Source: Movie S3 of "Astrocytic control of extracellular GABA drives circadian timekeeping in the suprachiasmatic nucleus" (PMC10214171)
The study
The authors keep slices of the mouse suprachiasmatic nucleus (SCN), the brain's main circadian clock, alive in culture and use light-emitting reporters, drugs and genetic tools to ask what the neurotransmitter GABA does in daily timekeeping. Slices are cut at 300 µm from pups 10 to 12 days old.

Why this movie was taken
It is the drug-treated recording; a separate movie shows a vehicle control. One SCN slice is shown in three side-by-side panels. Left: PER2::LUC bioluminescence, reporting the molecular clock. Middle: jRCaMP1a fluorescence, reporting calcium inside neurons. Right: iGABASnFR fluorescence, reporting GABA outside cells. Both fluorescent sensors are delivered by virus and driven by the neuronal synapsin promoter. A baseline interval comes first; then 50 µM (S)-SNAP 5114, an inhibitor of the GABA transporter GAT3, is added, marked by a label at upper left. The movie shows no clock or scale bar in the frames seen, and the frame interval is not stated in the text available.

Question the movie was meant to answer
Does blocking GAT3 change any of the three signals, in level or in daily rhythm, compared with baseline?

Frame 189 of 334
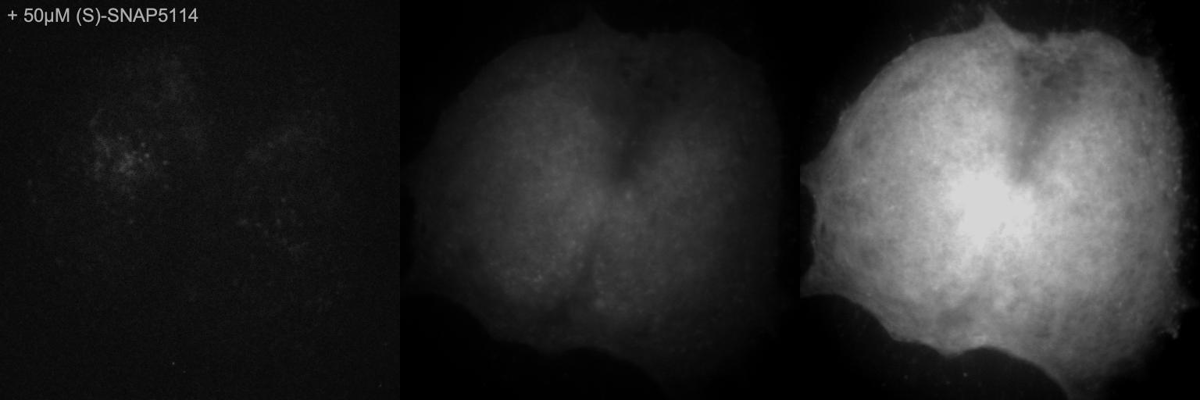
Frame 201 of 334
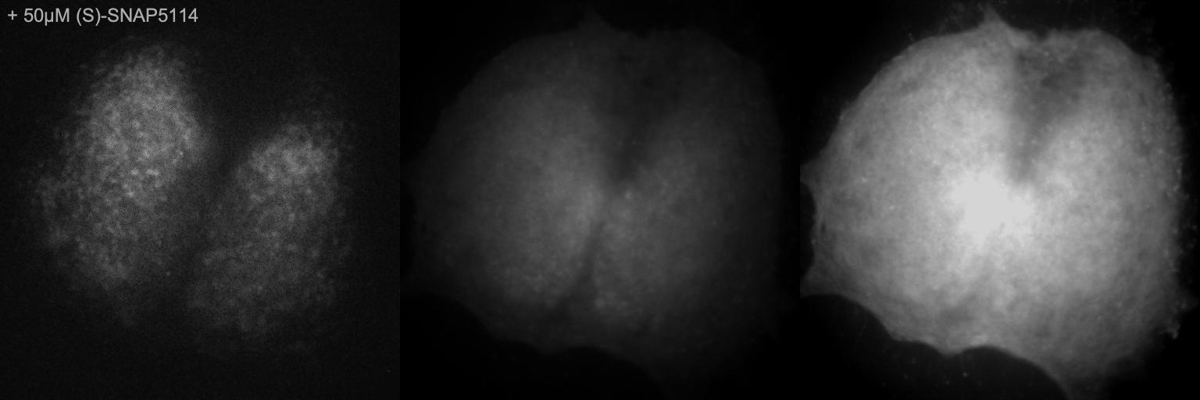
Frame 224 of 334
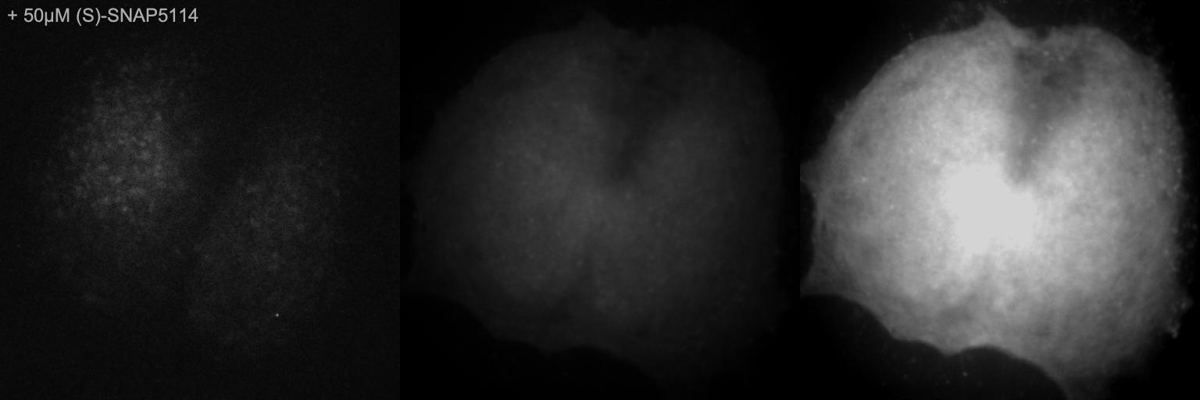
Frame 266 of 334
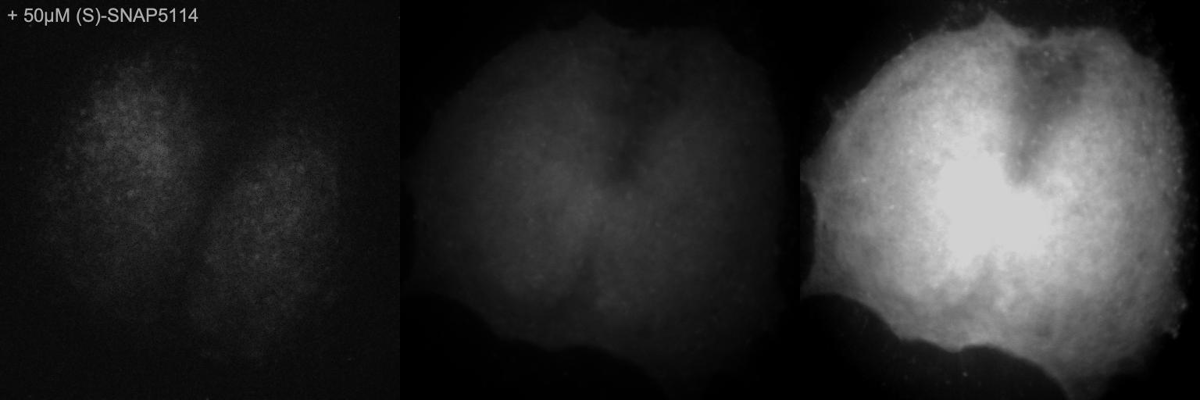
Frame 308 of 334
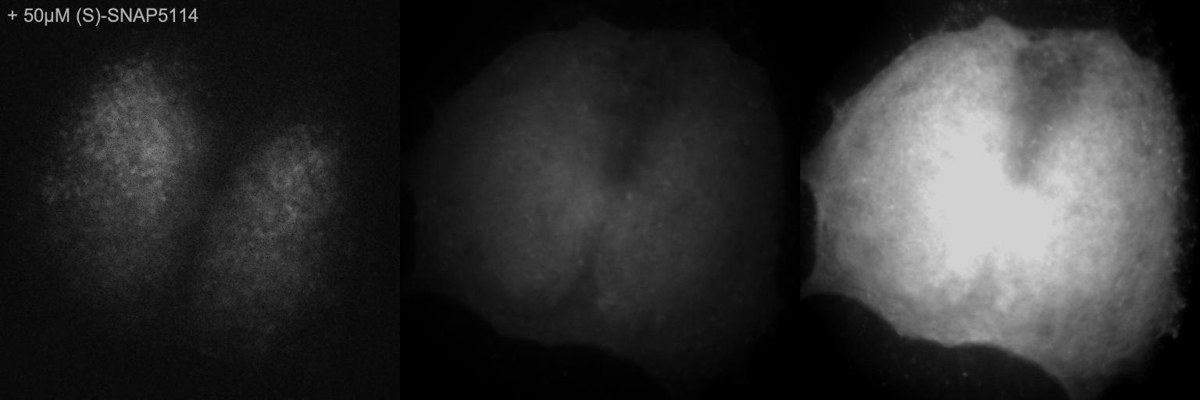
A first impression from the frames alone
With GAT3 inhibited, GABA loses its daytime fall but still rises in night-time steps, like a ratchet. After the drug, iGABASnFR holds nearly level while calcium is high and then steps up around the PER2 crest (from about frame 206 and again about frame 250), with the saturated midline zone enlarging. A rise that keeps its clock phase while the fall disappears suggests two separable processes: daytime GAT3-dependent clearance, and a night-time source or loss of other uptake that the drug does not stop. The last increment is small (about 2%), as if a new steady level were being approached, although saturation limits this. The steps are read from the signal; the two-process reading is inference.

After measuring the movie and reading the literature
GABA climbs in small clock-timed steps under GAT3 block
In one brain-clock slice with the GABA transporter GAT3 blocked, the GABA signal almost stops falling each day and still rises once per clock cycle at about a third of its normal size, but another treated slice in the paper keeps small falls and no test shows where the remaining rise comes from.

Three limits come first. Only one GAT3-blocked slice is filmed; the slope has no drift reference; nothing here tests where the remaining GABA comes from.

The pattern itself is real. Extracellular GABA normally rises around the PER2 crest and falls through the next day. In nuclear pixels below the display ceiling, baseline rises of 10-13% are followed by falls of 4-7%. After (S)-SNAP 5114 the signal rises in 3 of 3 cycles (4.8, 4.7, 2.9%) and has no net fall in 2 of 2 complete intervals (+1.5, +1.0%), although a brief fall follows drug addition. The same steps appear with caps from 180 to 205. The two rhythmic movies without GAT3 block keep their falls.

The word 'still' needs trimming. The drug removes about two thirds of the rise. A ratchet that kept the normal rise would step by 10-11%. The live question is whether rise and fall shrank alike on a steeper slope. My first answer was yes, and shrinking the vehicle rhythm to one fifth on a 5% slope does look very similar. Further tests point the other way for this slice: with drift fitted, about 30% of the rise and 5% of the fall remain, an evenly shrunk rhythm gives such asymmetry with p about 0.003, and a rise-only model has the best score. The fitted drift, about 3% per cycle, matches vehicle and late baseline. Against this, asymmetry disappears if the true slow climb is 4-5%, and single cycles are inconclusive.

The paper limits generality. Fig. S6 plots three treated slices: two climb with almost no falls, but the third keeps a small fall after each crest. One of them may be this slice.

The main result is already the authors': GAT3 block raises the trough, not the peak. They plot the climb, but I found no comment on residual steps, and they leave the night source open. A 2024 paper proposes daytime GAT3 uptake alternating with night-time astrocytic synthesis, and blocking synthesis weakened the rhythm. A review describes progressive daytime elevation.

So the waveform reading is partly supported in one slice. The two-process mechanism fits a published model but is untested here: incomplete block, GAT1, or altered neuronal release could equally leave a small night-time rise. What is left as new is the size and phase of that residual rise.

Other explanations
A. Even shrinkage of the whole rhythm on a steeper slow climb (about 30%). FOR: reproduces the raw steps; fits if drift is 4% per cycle or more; detrended trace still has crests and troughs of 2.2, 2.1, 1.2% against 8-9% at baseline; net climb rose from 2.3 to 6.4% per cycle at drug. AGAINST: p 0.002-0.003 and worse BIC when drift is fitted.
B. Full ratchet with the normal rise kept: rejected. It would give rises of 10-11%; seen 3-5%.
C. The mechanism read by the first reader, a separate night source or night loss of other uptake (about 25% as the cause of the residual rise; it is one cause within the best reading). FOR: published night-time astrocytic GABA synthesis. AGAINST: incomplete GAT3 block, GAT1, or a changed neuronal release rhythm would serve; none tested.
D. Display saturation (under 3%): same steps for caps 180-205.
E. Focus or movement (under 5%): drift 0.5 px or less, background 2.99 to 3.21. AGAINST my dismissal: sharpness falls over frames 189-240, though without daily steps.
F. Phase-independent smooth climb (under 3%): dG/dt-PER2 correlation 0.80.
G. Sensor compression at high GABA: not tested; may shrink the rhythm.

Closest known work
Nearest: PMC10214171 (source, opened). Same data; trough elevation and loss of rhythm reported, climb and steps plotted in Fig. S6. Left as new: only the measured size and PER2 phase of the residual rise, in 1 slice.
PMC11731042 (EMBO J 2024, passages opened): proposes the same two-process model, daytime GAT3 uptake (Slc6a11 peak CT6) alternating with night astrocytic GABA synthesis (Aldh1a1 peak CT13). Selegiline impaired the GABA rhythm; A37 damped it temporarily. Differs: tests synthesis; I found no GAT3-blocked recording in the passages read.
PMC7616557 (review, passages opened): GAT3 block causes 'progressive daytime elevation of [GABA]e that eventually obscures the rhythm'; astrocytic release 'remains to be seen'.
PMC5376383 (abstract opening only): night-active SCN astrocytes act through glutamate.

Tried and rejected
Cap sweep 180-205: unchanged. Focus, background, registration: no daily step source. Fixed-drift fits: outcome depends on drift. Per-cycle fits: too short, all intervals include zero. Free-cosine fit to the drug segment: unsteady period of about 44 frames, not used. Sinusoid, shifted and smoothed templates: worse BIC. My earlier simulation with high-frequency noise only gave 0 of 400 false positives, but is too lenient because slow noise was left out; a check replaces it. Vehicle control on the same template fit returns 0.98 and 0.84 with constant drift, a small asymmetry in the same direction. First template script failed on a format error and was rerun. S5 was not opened: no GAT3 block.

